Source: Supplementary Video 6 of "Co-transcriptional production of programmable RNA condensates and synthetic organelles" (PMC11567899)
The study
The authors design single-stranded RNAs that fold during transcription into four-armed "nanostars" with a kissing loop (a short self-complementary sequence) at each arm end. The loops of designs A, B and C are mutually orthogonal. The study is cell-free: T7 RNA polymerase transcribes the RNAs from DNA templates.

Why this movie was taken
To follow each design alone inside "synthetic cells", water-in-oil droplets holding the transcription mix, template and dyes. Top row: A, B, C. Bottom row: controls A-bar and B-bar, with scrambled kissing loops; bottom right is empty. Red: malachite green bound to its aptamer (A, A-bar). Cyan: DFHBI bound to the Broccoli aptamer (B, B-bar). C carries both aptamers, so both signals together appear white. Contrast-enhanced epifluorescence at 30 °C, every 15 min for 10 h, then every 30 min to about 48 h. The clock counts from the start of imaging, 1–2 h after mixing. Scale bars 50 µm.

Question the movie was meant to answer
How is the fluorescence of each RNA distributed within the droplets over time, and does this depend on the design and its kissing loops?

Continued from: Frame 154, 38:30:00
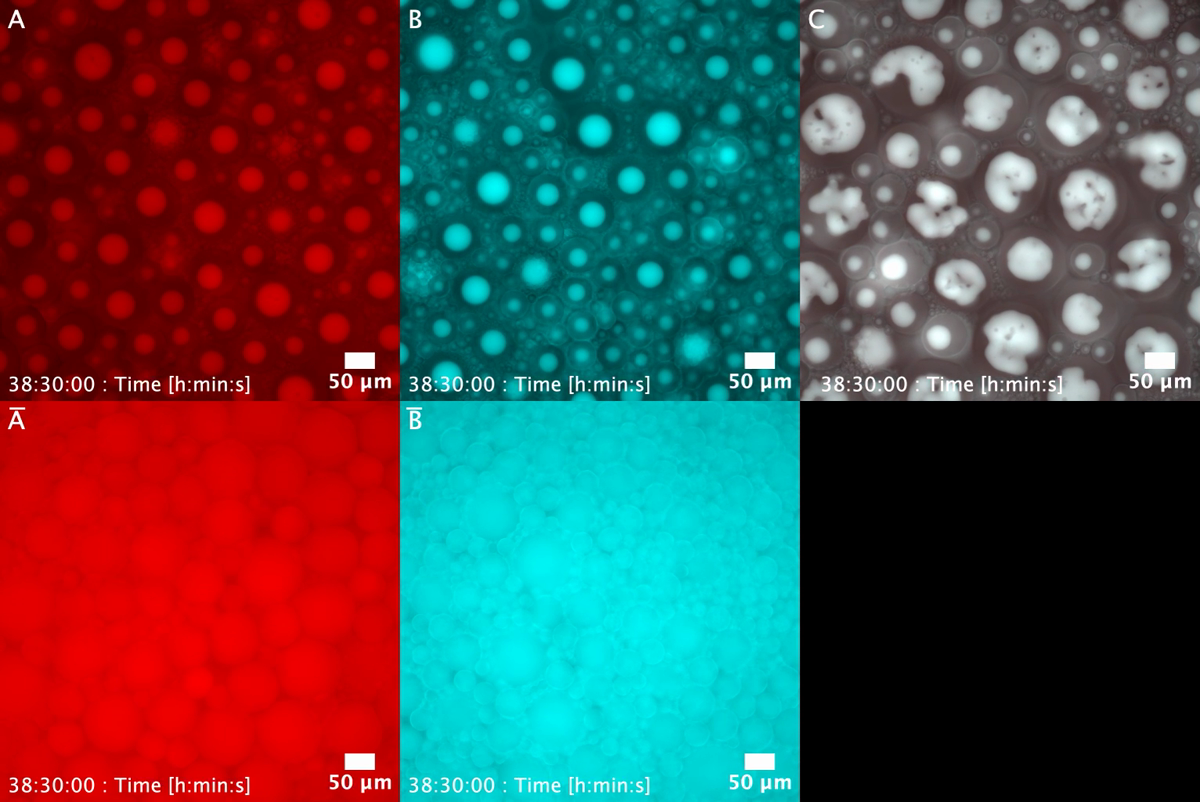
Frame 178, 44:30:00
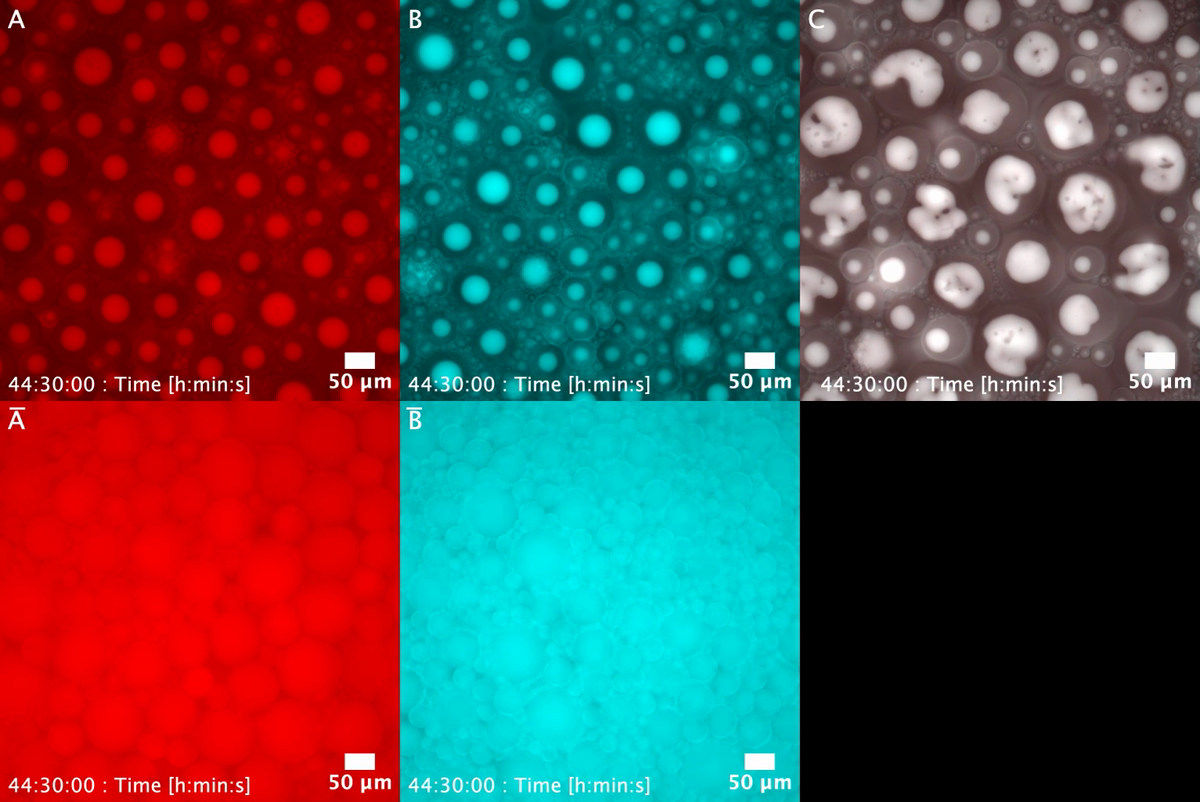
The three designs are now close to their final forms, and only C's network is still visibly relaxing. A few C bodies lose small pores, smooth their margins and draw in slightly, while the crescent-shaped, deeply notched and most lobed condensates keep their overall form. Some loop pairs therefore probably still exchange after about 44 hours, but too slowly to round the largest bodies within the movie. Whether C would eventually become spherical or is stiffening remains open.

C's faint shift toward malachite green reflects a continued gain of that signal, by about an eighth, rather than fading of DFHBI: Broccoli signal on the C bodies stays level, and B's spheres and B-bar dim by only a per cent or two.

A and B spheres keep their size and number, so neither dissolution nor appreciable growth is evident. A's malachite green signal recovers by about a tenth, more on the side that had dimmed most, so an optical change across this field remains a plausible cause of the dip. A-bar stays bright and B-bar diffuse, neither with condensates: the scrambled-loop RNAs remain dispersed, so stable condensation depends on matching loops, while its shape depends on which loops are used.

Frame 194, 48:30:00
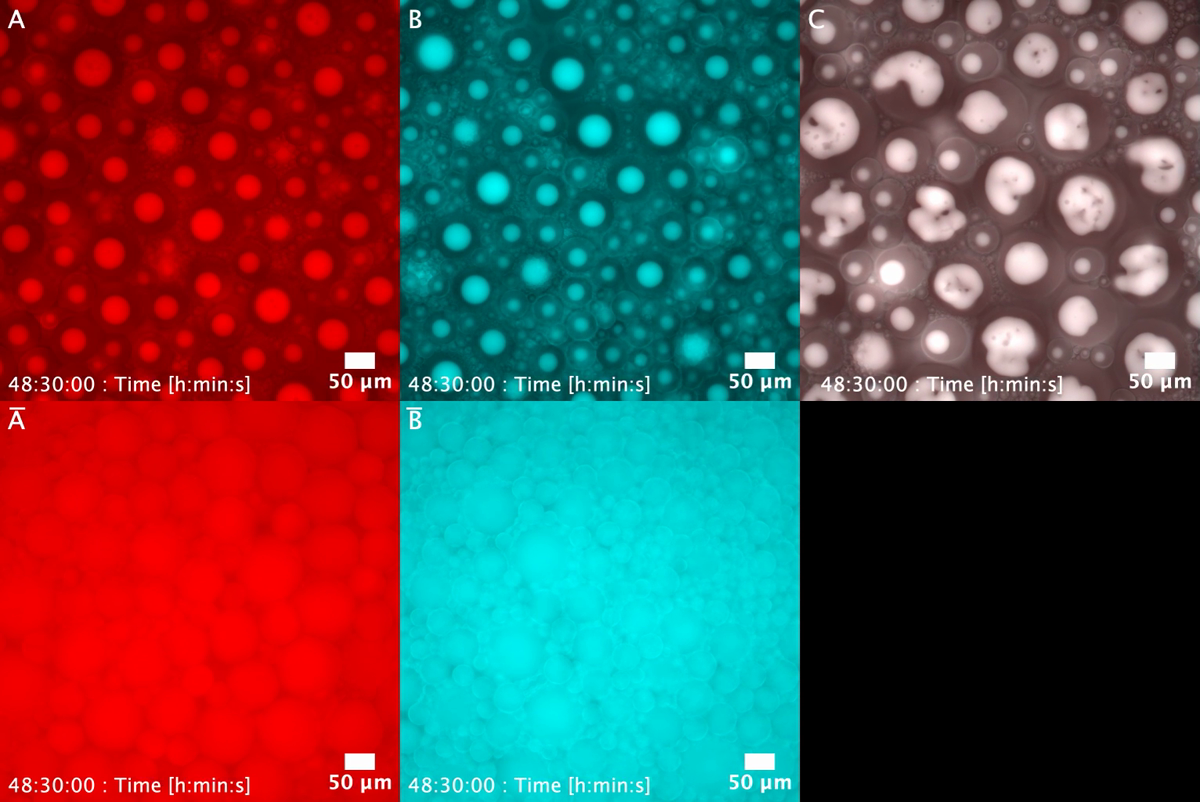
The RNA assemblies end the movie in three stable arrangements: A and B as rounded liquid condensates, C as slowly relaxing, mostly irregular bodies, and the scrambled-loop RNAs dispersed. C changes little over these four hours. Its crescents, deep notches and several pores persist, with at most slight smoothing of margins, so loop exchange is now too slow to reshape large bodies within hours, whether through high viscosity or gradual stiffening.

A's spheres brighten by nearly a fifth but do not enlarge, and the surroundings brighten in the same proportion, so the signal is recovering across the field rather than reporting condensate growth. This makes permanent dye loss, bleaching or RNA breakdown poor explanations for the earlier dimming. Changing illumination of this field is a simple explanation; dye returning to the A sample is possible. C and A-bar gain only a few per cent, so a change shared by all samples cannot account for it alone.

B's spheres are unchanged. A-bar and B-bar still show no condensates after two days despite strong aptamer signal. Almost none of their area reaches the top of the display range, so bright condensates are not being masked, and condensation requires matching loops.

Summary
T7 RNA polymerase fills each droplet with RNA nanostars, whose four self-complementary kissing loops can link them into a network. Whether they condense, and how fast the condensate reshapes, depends on those loops. At the start B formed open, branched clusters that were compact and spiky by 00:15; C formed fine branched specks, and A was barely detectable. B's small bodies rounded within about an hour and its largest by about 02:00, then enlarged in place. A formed near-round bodies by about 00:45, and touching A bodies fused and rounded within about 45–90 min from 01:30 to 08:00, so loop pairs exchange quickly enough for liquid flow. B stopped growing by about 06:00 and A by about 10:00, probably because transcription slowed. C's network filled its droplets and coarsened from the start, then from about 08:00 drew together, rounding first at short range. Its bodies covered almost a third less area by 48:30, yet many large ones remained notched. A-bar and B-bar accumulated aptamer signal but stayed dispersed for two days.

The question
RNA distribution clearly depends on the design and its kissing loops. A and B concentrate into rounded condensates, probably one main body in most droplets (08:00 to 48:30). C becomes a droplet-spanning network (08:00), then compact, mostly irregular bodies (26:30 to 48:30). Scrambled-loop RNAs remain evenly distributed: B-bar is bright without condensates by 04:15, and A-bar by 26:30. The movie answers the distribution question clearly; the control panels are almost unsaturated, so bright clusters would have shown. It only partly explains why the designs differ. Loop-pair lifetime is inferred, although the paper's bulk melting movie (Supplementary Video 2) supports stronger bonding in C: A disperses by about 44 °C, B by about 46–47 °C and C only by about 51–52 °C. C also carries two aptamers and may differ in RNA yield. Brightness cannot compare amounts.

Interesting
B begins branched and rounds within one to two hours, whereas C passes from branched to smoother over days. Both may follow one pathway, sticking first and relaxing later, at different viscosities. I am fairly confident, since the melting order matches; in related three-armed kissing-loop RNA nanostars, one variant fused over hours and another showed no fusion in three hours (PMC11289419). Fusion timing and loop swaps in an otherwise identical nanostar would test it.

C's smaller bodies are rounder, while large crescents persist. Viscous flow takes longer over larger distances, but ageing may also stiffen the network. The size trend is fairly clear, though defocus contributes; the cause is uncertain. Measuring relaxation time against size, and warming old condensates to see whether they round, would separate these explanations.

Malachite green is a misleading clock. On C, whose transcript carries both aptamers, Broccoli signal nearly levels by about 06:00 while malachite green climbs for two days, so dye delivery or binding probably lags behind RNA, unless DFHBI ran short. In A it dims between about 18:00 and 29:30 and recovers by 48:30 without size changes, with condensates and surroundings changing nearly in proportion, while A-bar and C rise throughout. Changing illumination of that field, or dye movement in that sample, could explain the dip; RNA loss seems unlikely. My confidence in the cause is moderate to low. A covalently labelled RNA, dye-only droplets and a reference fluorophore would distinguish them.

